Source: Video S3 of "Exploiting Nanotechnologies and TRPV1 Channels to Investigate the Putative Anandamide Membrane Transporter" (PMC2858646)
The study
The authors ask whether the lipid anandamide (AEA) needs a membrane protein to enter cells. They use TRPV1, a calcium channel with an intracellular AEA binding site, as a sensor of entry, and compare free AEA with AEA packed in poly-ε-caprolactone nanoparticles (PCL-NP-AEA), with and without uptake inhibitors.

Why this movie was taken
It is the nanoparticle condition without inhibitor. A living HEK-293 cell overexpressing human TRPV1 is given 1 µM PCL-NP-AEA (label "hTRPV1HEK - nanoAEA 1uM") at about 24°C. Imaging is label-free digital holographic phase microscopy in transmission with a 532 nm laser. Colours are not stains: they code light phase (optical path length), which depends on both cell thickness and refractive index. No colour key or scale bar is given. Single panel; the printed clock runs from 2 to 598 s, about 2.5 s per movie frame. Holograms were recorded during addition of compounds, but the exact moment of addition in this clip is not marked.

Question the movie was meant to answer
Does the cell's surface topology change over time with nanoparticle-packed AEA, and if so, when, where and how?

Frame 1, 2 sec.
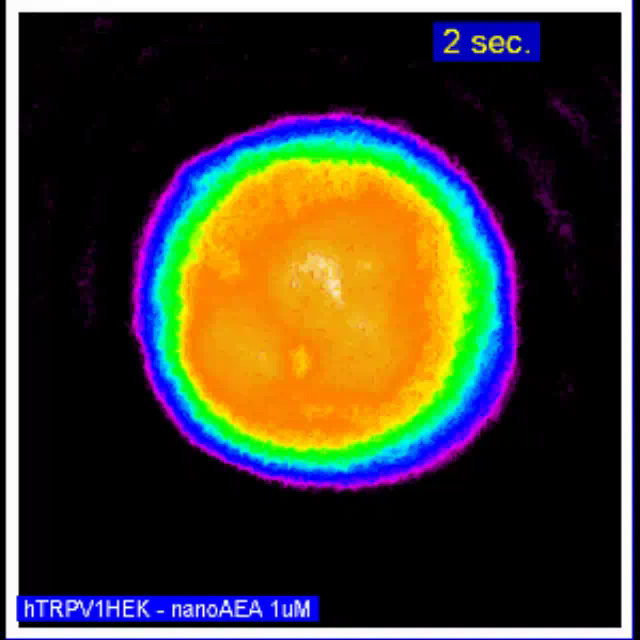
This HEK-293 cell has been made to carry large amounts of human TRPV1, a cation channel that lets calcium in when anandamide (AEA) occupies a binding site reached from the cytosolic side. AEA must therefore cross or enter the plasma membrane before the channel can report it. Free AEA is a lipid that may partition straight into the bilayer or be helped by a putative transporter; packed in poly-ε-caprolactone particles, it could instead arrive by endocytosis or by release at or inside the membrane. Calcium entry could then act on the cortical actin and on cell volume, so the cell's relief may change, though phase alone reports neither calcium nor AEA.

At 2 s the cell is rounded and intact, with a smooth, nearly circular margin and no blebs or protrusions. Optical path appears to climb steeply from the edge to a broad plateau, as expected of a dome-shaped, poorly spread cell. The plateau is uneven: a main off-centre rise, a lower neighbouring mound and a small spot between them, probably nucleus and dense organelles, or surface relief, which phase cannot separate. Because the moment of addition is unmarked, I treat this as the starting state, not as proven pre-treatment.

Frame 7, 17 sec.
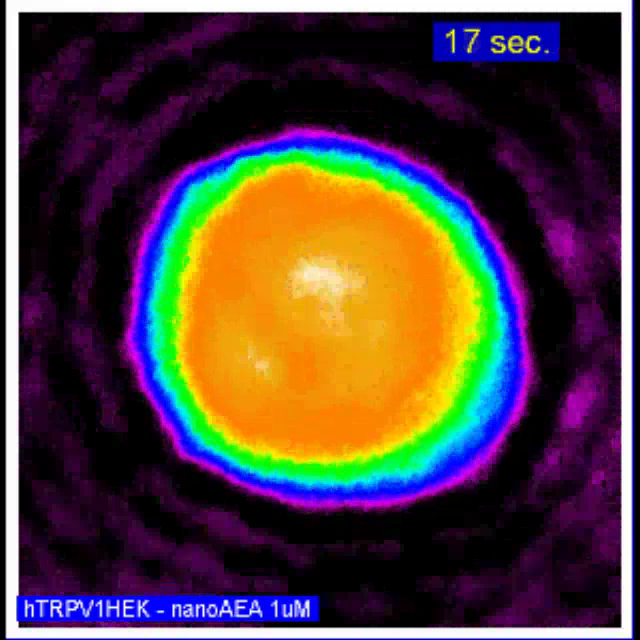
The cell is losing its symmetry: its rounded body becomes slightly angular, as if cortical tension or adhesion were no longer even around the edge. From about 8 s one flank pushes gradually into a blunt corner, and by 17 s the opposite and upper margins are also faceted. The upper slope steepens while the slope beside the corner stays broad, so material is probably shifting toward that side. No bleb or thin protrusion forms, and the membrane looks intact.

Optical path over the plateau also rises and evens out. The small spot between the mounds, better read as a local dip, fills in by 7 s. Thickening, denser cytoplasm or organelle movement could do this, but the background phase rises too, so a baseline or focus shift may contribute.

Calcium entering through TRPV1 could remodel cortical actin within seconds, but early AEA release, flow from the addition, or spontaneous cortical movement would fit equally well.

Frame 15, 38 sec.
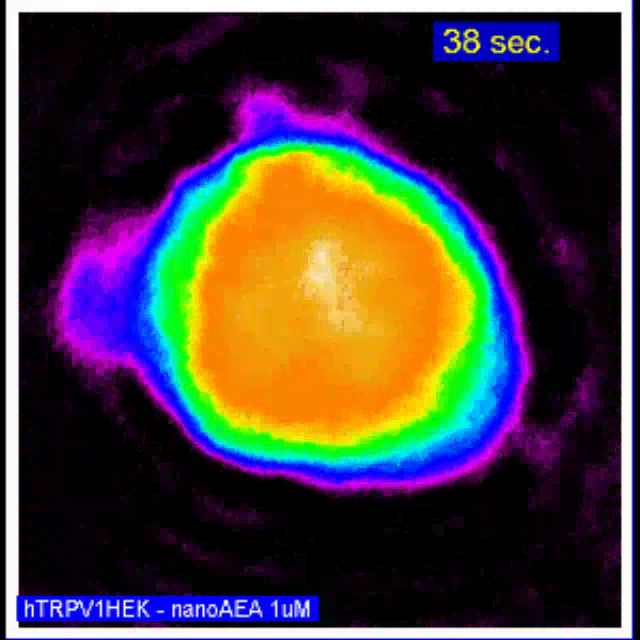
The cell now breaks its smooth margin and pushes out thin protrusions, a much faster change than the earlier faceting. A small bulge on the upper margin starts as a faint fringe at about 23-27 s and is distinct by 33 s. On the flank opposite the blunt corner, the margin is still intact at 28 s, a faint lobe shows at 33 s, and by 38 s it is broad and optically denser. A fainter wisp appears beside the corner. The main body becomes more angular and its plateau narrows, so the earlier idea of material shifting toward the corner does not predict where the largest outgrowth forms.

Such rapid, rounded, low-phase growth probably means blebbing: cortical contraction drives organelle-poor cytosol out where membrane has loosened from actin. A thin lamellipodium is possible. The baseline also varies, but cannot explain localized, growing lobes.

Calcium through TRPV1 could activate myosin and weaken membrane-cortex attachment, though this movie does not show AEA entry.

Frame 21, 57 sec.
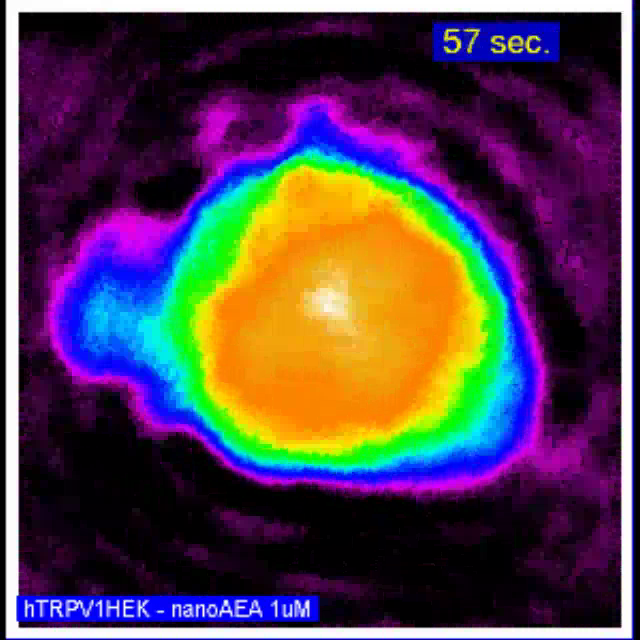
The cell is now filling the protrusion on its flank more than lengthening it. From about 42 s the lobe's length beyond the body hardly changes, while optical path inside it rises to about 48 s and then levels off, staying continuous with the body through a broad neck. This fits cytosol pushed into a bleb better than a flat lamellipodium, though denser contents would also raise phase. The background rises too around 48 s, but the interior gain began earlier and is localized.

The body changes in parallel: between 49 and 57 s, an eight-second jump between consecutive images, its upper shoulder loses optical path and the high plateau shrinks around a compact central peak. Body and lobe have also shifted sideways together, so the lobe's edge has not retracted. Contraction is probably redistributing cytoplasm, some perhaps into the lobe. A small new bulge opens at the lobe's base, and the upper bulge sharpens into a point, more like a tethered or actin-supported tip than a round bleb. The jump hides which of these came first.

In other cells, blebs expand for roughly 10-30 s and retract over one to two minutes as actin rebuilds beneath them (PMC4632591); no clear retraction shows here. Sustained calcium entry could delay that repair, but this is a guess.

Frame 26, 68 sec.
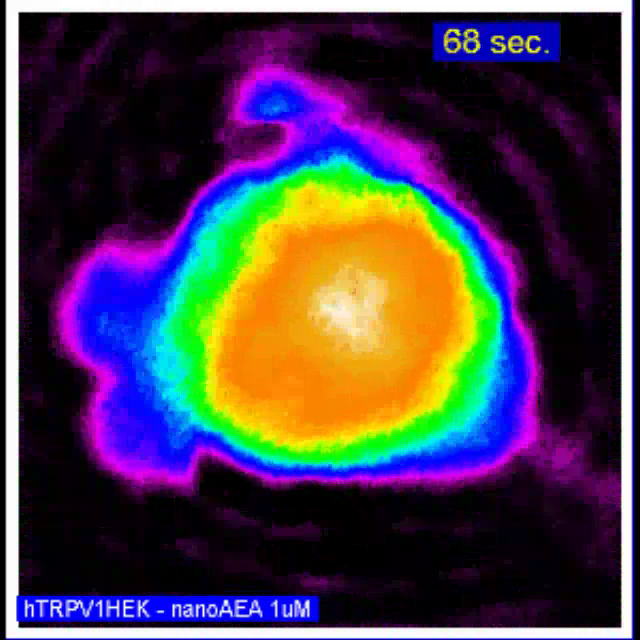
The cell is now blebbing at a second site while its first bleb partly empties. The small bulge at the first lobe's base barely changes until 58 s, then swells into a broad lobe by 62-63 s and nearly stops. Over those same few seconds the first lobe loses a little optical path although the background is rising, and by 68 s its upper and outer edges have drawn in slightly. Some cytosol may flow through the shared base from one bleb to the other, but the newcomer gains several times what its neighbour loses, so most of its filling must come from the body, where membrane has come off the cortex. The falling baseline exaggerates only the later dimming.

On the upper margin, the pointed tip shortens as a faint patch beside it becomes a compact knob, joined to the body by a curved stalk at 67-68 s. This suggests a thin, bent protrusion rather than the simple spike I described.

The body's upper shoulder keeps thinning while its central peak broadens, even as background falls, consistent with continuing contraction. Sustained calcium entry could drive this, but phase cannot show it.

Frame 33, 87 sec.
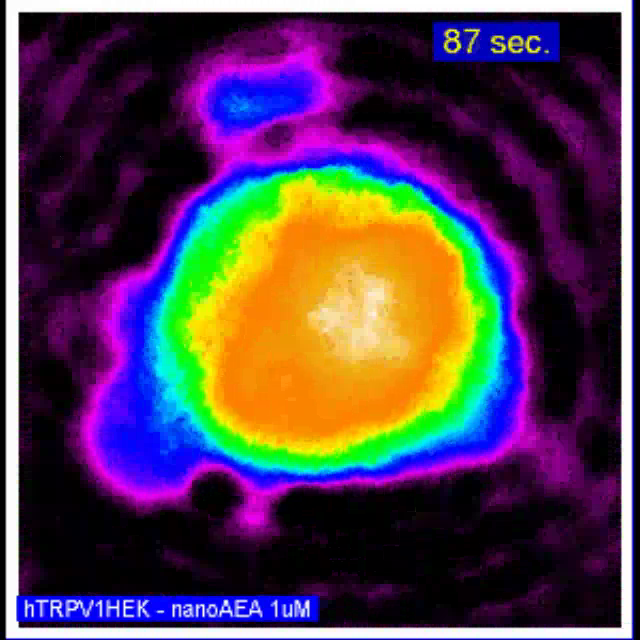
The cell is now retracting its first bleb and rounding up again. The upper flank lobe's outer edge holds until about 77 s, then collapses to a shallow shoulder by 82-87 s, while the lobe at its base persists. Meanwhile the body's upper shoulder regains optical path toward that flank, and the blunt corner draws in. Actin and myosin have probably reassembled under the bleb membrane and pushed cytosol back. The lobe lasted about 50 s and collapsed within about 10 s of its edge starting back. In other cells retraction usually takes one to two minutes (PMC4632591), so this bleb is brief, which weakens my guess that calcium was delaying repair.

The upper knob becomes denser through 83 s, even after the background falls, while its broad stalk thins to faint strands. By 87 s it is flatter and less dense, with a gap beneath it. Contents were probably trapped in a pinching, tethered bleb, although tilting could also change its phase; full separation is not shown.

A small stub appears on the lower margin by 82 s, so surface activity continues.

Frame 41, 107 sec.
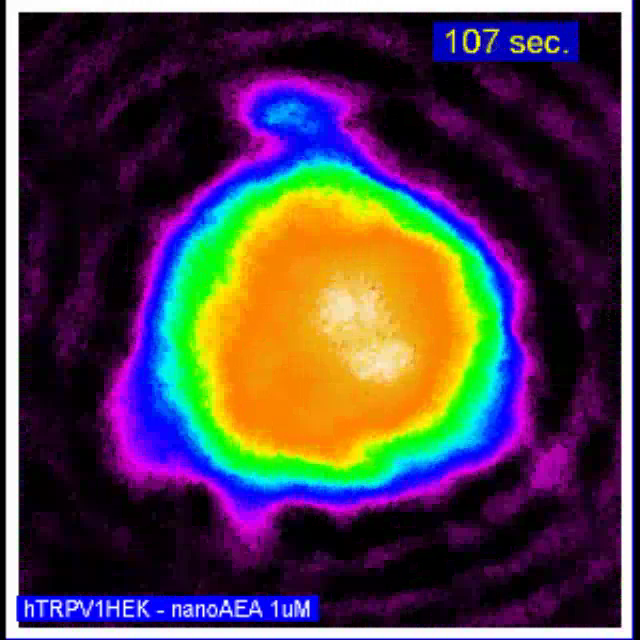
The cell is taking its protrusions back in, so this first round of blebbing is mostly reversing. The remaining shoulder of the first bleb is gone by 93 s. The second bleb holds until about 98 s, then loses optical path and shrinks by 107 s to a small triangular remnant, after roughly 45 s. That resembles the first bleb's lifetime and fits actin and myosin rebuilding beneath the membrane and returning cytosol to the body.

The upper knob was not severed, so my pinching idea now looks wrong. Its trailing arm shortens, its core condenses through 103 s even after the background falls, and a broad, filled neck joins it to the body. By 107 s the core is less dense and the upper margin peaks toward it, probably as contents drain back or tension pulls the cortex out.

The lower stub becomes a tapered point, and the central peak splits into two mounds, perhaps from organelle movement. Recovery does not show whether calcium entry has ended.

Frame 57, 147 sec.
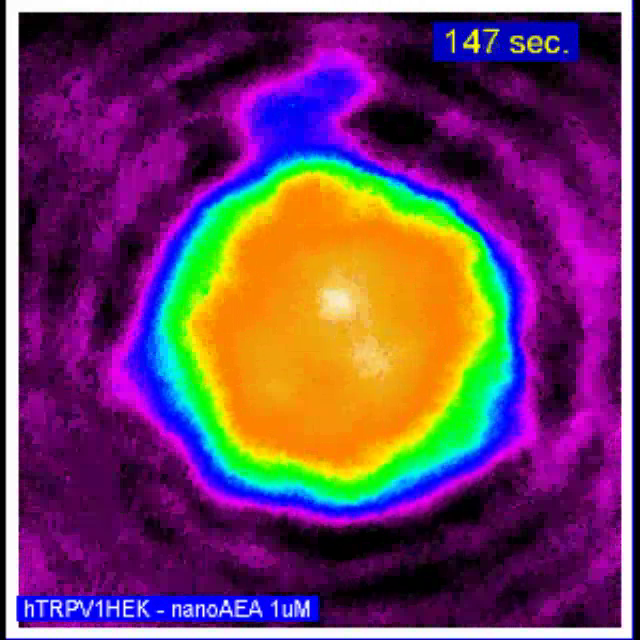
The cell finishes taking back its flank protrusions but renews outgrowth at its upper margin, so recovery is local. The second bleb's remnant and the lower stub shrink through 118 s and are nearly gone by 127 s, leaving a rounder body, as expected if a contractile cortex has re-formed there.

The upper knob first loses its dense core and shortens into a tapered mound by 127-133 s, then broadens on its other side by 138 s and sends out an oblique lobe by 147 s. Growth has begun before the late background rise. The neck stays wide and filled, so cytosol probably enters a bleb reopening at a weak cortical site, though actin-driven extension is possible.

The body's high plateau spreads toward this site while the two central mounds fade, the lower one more, even as the background rises. Organelles or cytoplasm are probably redistributing. The flank margins sharpen again into small points. Repeated activity could reflect continuing calcium entry through TRPV1, but ordinary cycles of cortical tension would also fit.

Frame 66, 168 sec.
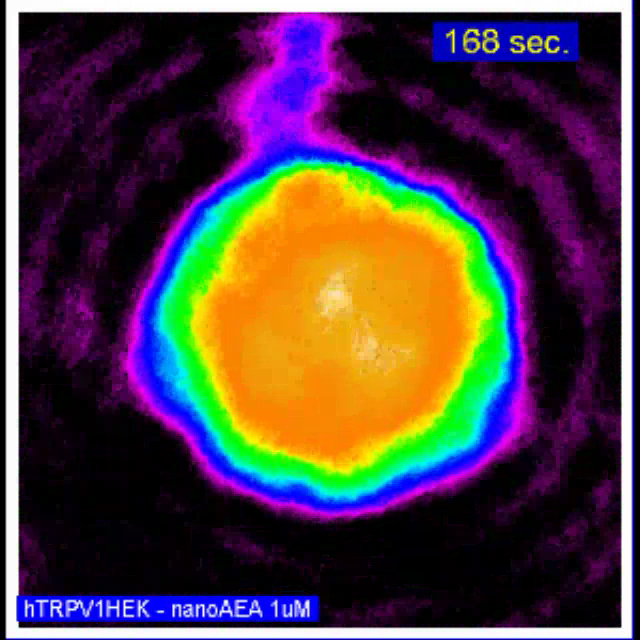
The cell is now concentrating its outgrowth in one elongated protrusion at the upper margin. The oblique lobe extends along a faint track already present at 147 s and reaches the edge of the view by 152 s, so its tip and full length are hidden. From about 157 to 168 s the outer part gains optical path even as the background falls, while the basal swelling dims and its neck narrows. Cytosol is probably moving outward from the base, though the falling baseline exaggerates the basal loss.

This column fits a simple rounded bleb less well than I suggested at 147 s. A bleb drawn out along a membrane tether, or an actin-supported extension, is now more plausible; an attachment beyond the view could also be pulling it.

The body's outline hardly changes, so the activity remains local. Calcium entry through TRPV1 could weaken the cortex, but it would not by itself explain why this site keeps being reused.

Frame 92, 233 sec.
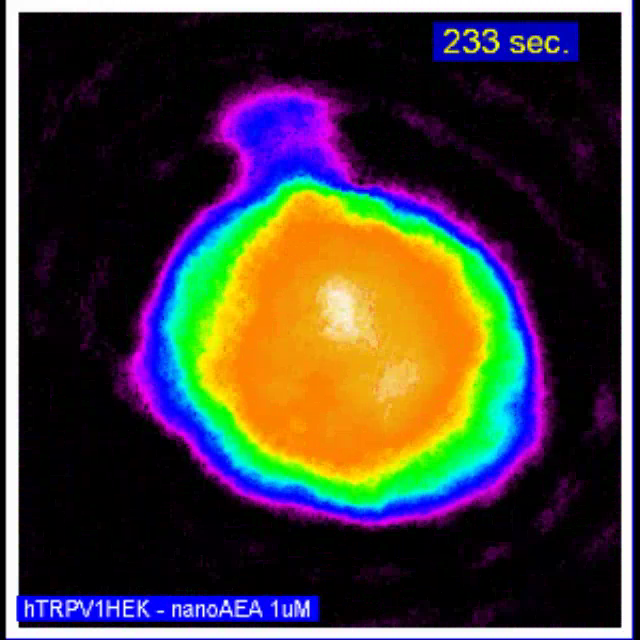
The cell is now reeling its long upper protrusion back in and packing the contents into a short, blunt knob. The neck is thinnest at about 178-188 s; the free tip comes into view by about 192 s, the outer part condenses into a rounded head on a narrow neck by 202 s, and by 233 s the neck is broad and filled. The head and neck gain optical path while the background falls, so shortening is probably concentrating or thickening the contents rather than simply draining them.

The body is remodelling at the same time: the margin beside the neck recedes by about a tenth of the body radius while the blunt corner on the opposite side bulges by about a sixth, and the far margin between them hardly moves. The cell is therefore lengthening toward the corner, not just drifting, as if a cortex contracting near the neck were pushing cytoplasm into a softer side. This carries the tip back a little but cannot explain the shortening.

Because the tip returns freely, the outside anchor I suggested at 168 s is now less likely. Retraction takes tens of seconds, slower than the flank bleb's collapse, which suggests actomyosin working along a column, with membrane tension helping.

The upper central mound enlarges, perhaps from organelle movement. Whether TRPV1 is still admitting calcium remains unknown.

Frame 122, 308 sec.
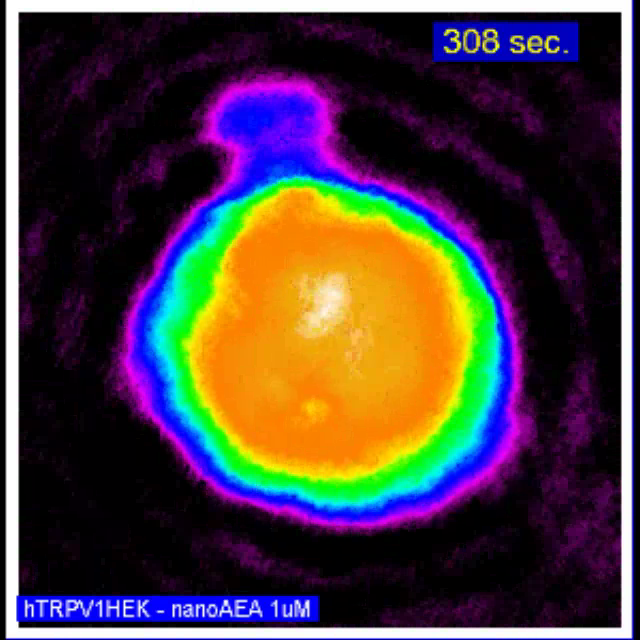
The cell has stopped reeling in its upper protrusion and is holding it as a short knob. The knob dips slightly through 258 s, partly carried by the body, then by 308 s regains its height and a rounder head on a clearer waist. Its brief density gain around 272-283 s coincides with a rise in background, so it is not good evidence of filling. Lasting far longer than either flank bleb, this stump probably has a rebuilt actin cortex of its own, with contractile tension balancing cytosolic pressure. A membrane neck too stiff to flatten could also hold it.

The body meanwhile rounds up: the bulge at its blunt corner draws back in, and the plateau's peak toward the neck becomes blunter by 297-308 s, as if the pull there were easing. Inside, a small dip in optical path opens away from the neck, patchy at 242-258 s and compact by 293 s, its floor lower than the plateau around it. A vacuole, a gap between organelles or a surface pit would fit. The second central mound fades and re-forms closer to the main one, probably through organelle movement or slow cell rotation.

No new bleb opens, so the cortex is quieter, but this does not show that TRPV1 has closed or desensitized.

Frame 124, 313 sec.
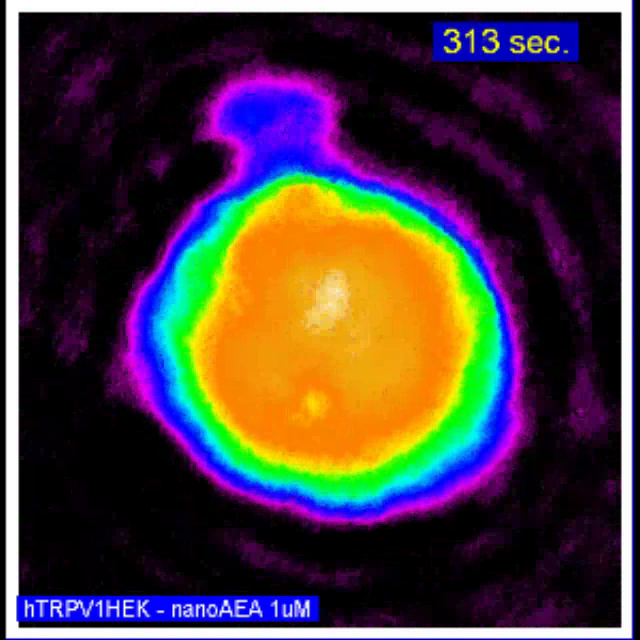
The cell is holding its new shape over these five seconds: the knob persists on its neck, no new bleb opens, and the body keeps its rounded outline. The body and the knob's tip edge the same small distance toward the knob's side, so the stump keeps its length and neither retracts nor extends. The neck and the neighbouring part of the head lose a little optical path, perhaps through slight drainage of cytosol, though the background also falls.

Inside, the main central peak narrows and the second mound almost disappears between 312 and 313 s, while the small dip farther from the knob stays distinct. Because the dip keeps its place as the peak dims, it is probably a real local feature, such as a vacuole or a surface pit, rather than a general phase change; phase cannot say which, and its low optical path gives no support for a dense nanoparticle cluster. The steady outline is consistent with a cortex that has largely rebalanced tension against pressure, and says nothing direct about TRPV1 activity.

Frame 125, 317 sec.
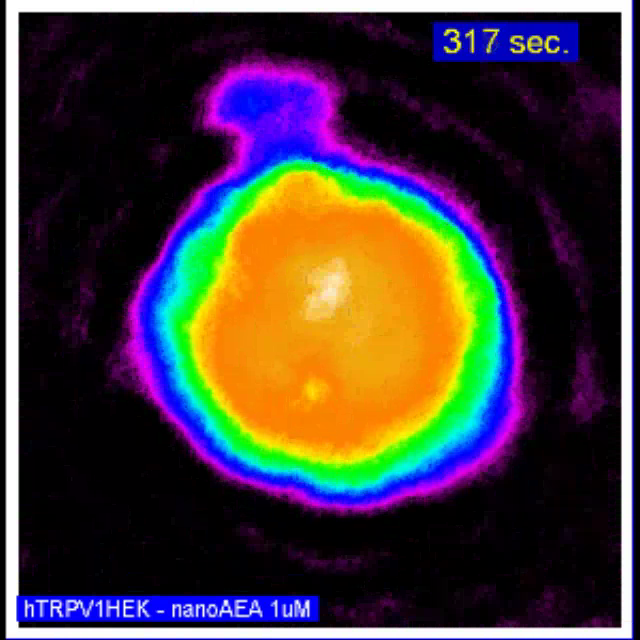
The cell is holding its shape while moving almost as a single unit, so this is displacement, not a new round of remodelling. The far margin, internal dip, central peak, neck and knob tip all shift toward the knob's side by nearly the same amount, about 3% of the body's width in four seconds, and the stump keeps its full length.

A weakly attached, rounded cell could roll or be nudged by flow, but stage drift would look the same. Rolling is less likely because the internal landmarks keep their spacing. The dip travels with the body, as a vacuole or surface pit of the cell should.

The knob's slight dimming accompanies a falling background, so it does not show cytosol draining. No bleb opens or closes, consistent with a temporarily balanced cortex, whatever TRPV1 is doing.

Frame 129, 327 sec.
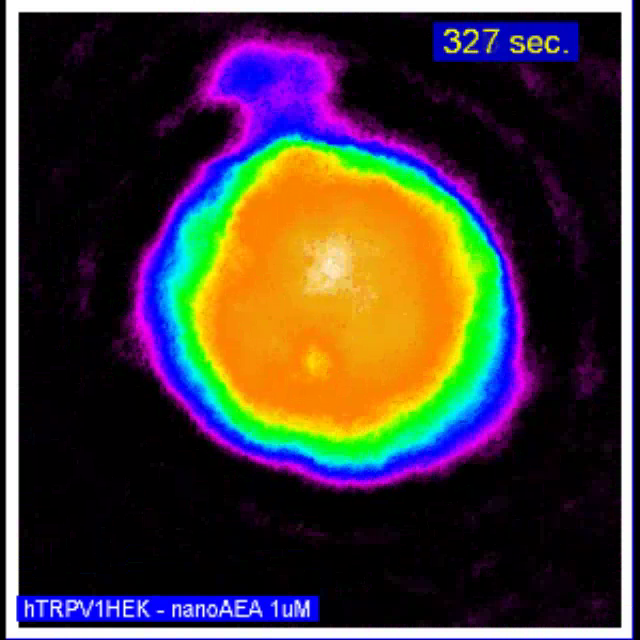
The cell keeps its shape and continues to move as one unit toward the side bearing its knob, so this is still displacement rather than remodelling. From 318 to 327 s the far margin, internal dip, central peak, neck and knob tip advance by similar amounts, and the stump keeps its length; since 308 s the body has moved about a tenth of its width. The spacing again argues against rolling, but weak adhesion, flow and stage drift remain possible.

The knob's neck and the adjoining side of its head dim more than the rest of the head. Some cytosol may be draining, but the falling background could push this thin region toward the detection limit. A faint streak beside the head from 322 s might be a fine membrane strand, though it is no stronger than the diffraction fringes.

The second central mound faintly returns beside the main peak by 322 s. Since it nearly vanished at 312-313 s, that loss probably reflected small phase fluctuations rather than lasting organelle movement. No new bleb opens, so the cortex still appears balanced.

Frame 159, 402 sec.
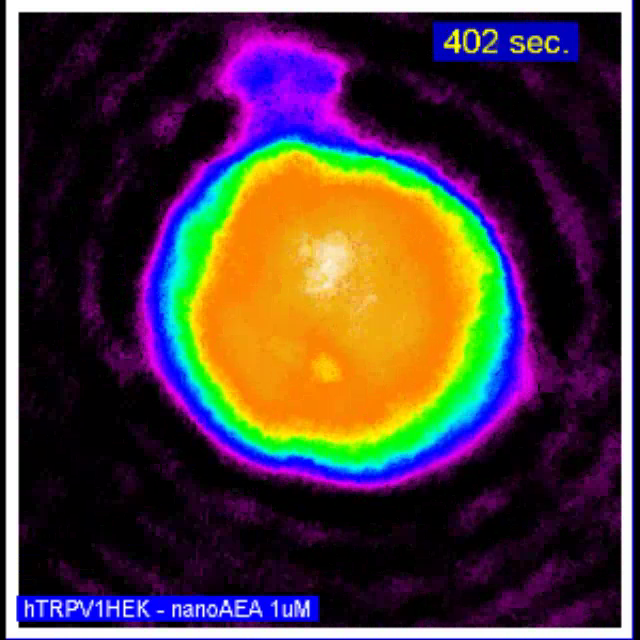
The cell now holds its form for over a minute, with slow tightening of the body rather than new blebbing. The high plateau spreads outward while the margin stays within about 2% of where it was, so the sides steepen, most clearly at the blunt corner, where the upper slope advances by about 5% of the body radius. A rising background would widen both contours, so it cannot by itself explain slopes that advance behind a fixed edge. Cortical tension is probably rounding the cell and gathering cytoplasm inward.

The knob keeps its length and filled neck, but its dense contents, first concentrated on one side of the head, spread across it by 338 s. Cytosol evidently still redistributes inside the stump, whose persistence fits a stabilized cortex.

The drift toward the knob has stopped. The internal dip shifts slightly away from the central peak and becomes elongated, suggesting modest organelle movement or slight rotation. The peak's broadening around 377-388 s partly reverses. The streak I considered a membrane strand does not follow the head and blends into the fringes, so it is probably diffraction. TRPV1 activity remains unresolved.

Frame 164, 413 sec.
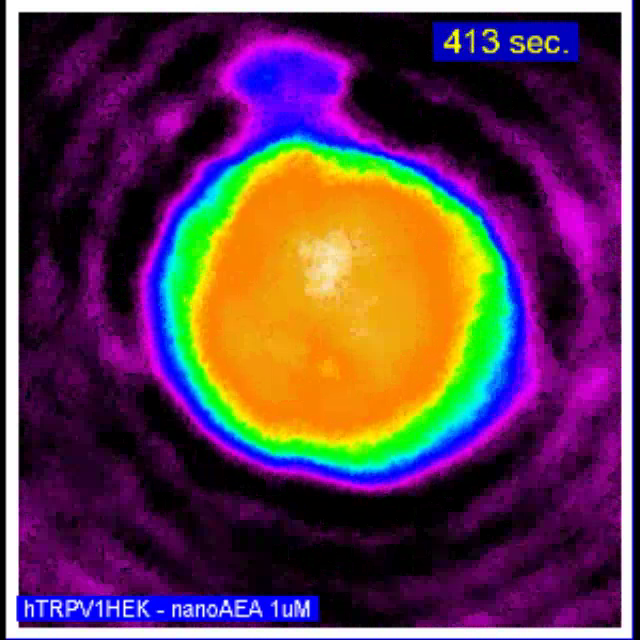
The cell keeps its balanced shape for another 11 seconds: the body margin and the knob on its broad neck barely move, and no bleb opens or retracts. The wider halo and the stronger signal beside the small flank point come with a rising background, especially by 413 s, so they do not show new membrane outgrowth. The knob's slightly fuller head could have the same cause. A stabilized actin cortex in both body and stump still fits best.

The clearest internal change is that the small dip becomes shallower and smaller from about 407 s. A rising background lifts the dip's floor along with everything else and would by itself make it look smaller, so this is not good evidence that a vacuole or surface pit is closing. It cannot be read as nanoparticles releasing AEA. A steady surface is compatible with TRPV1 open, desensitized or closed.

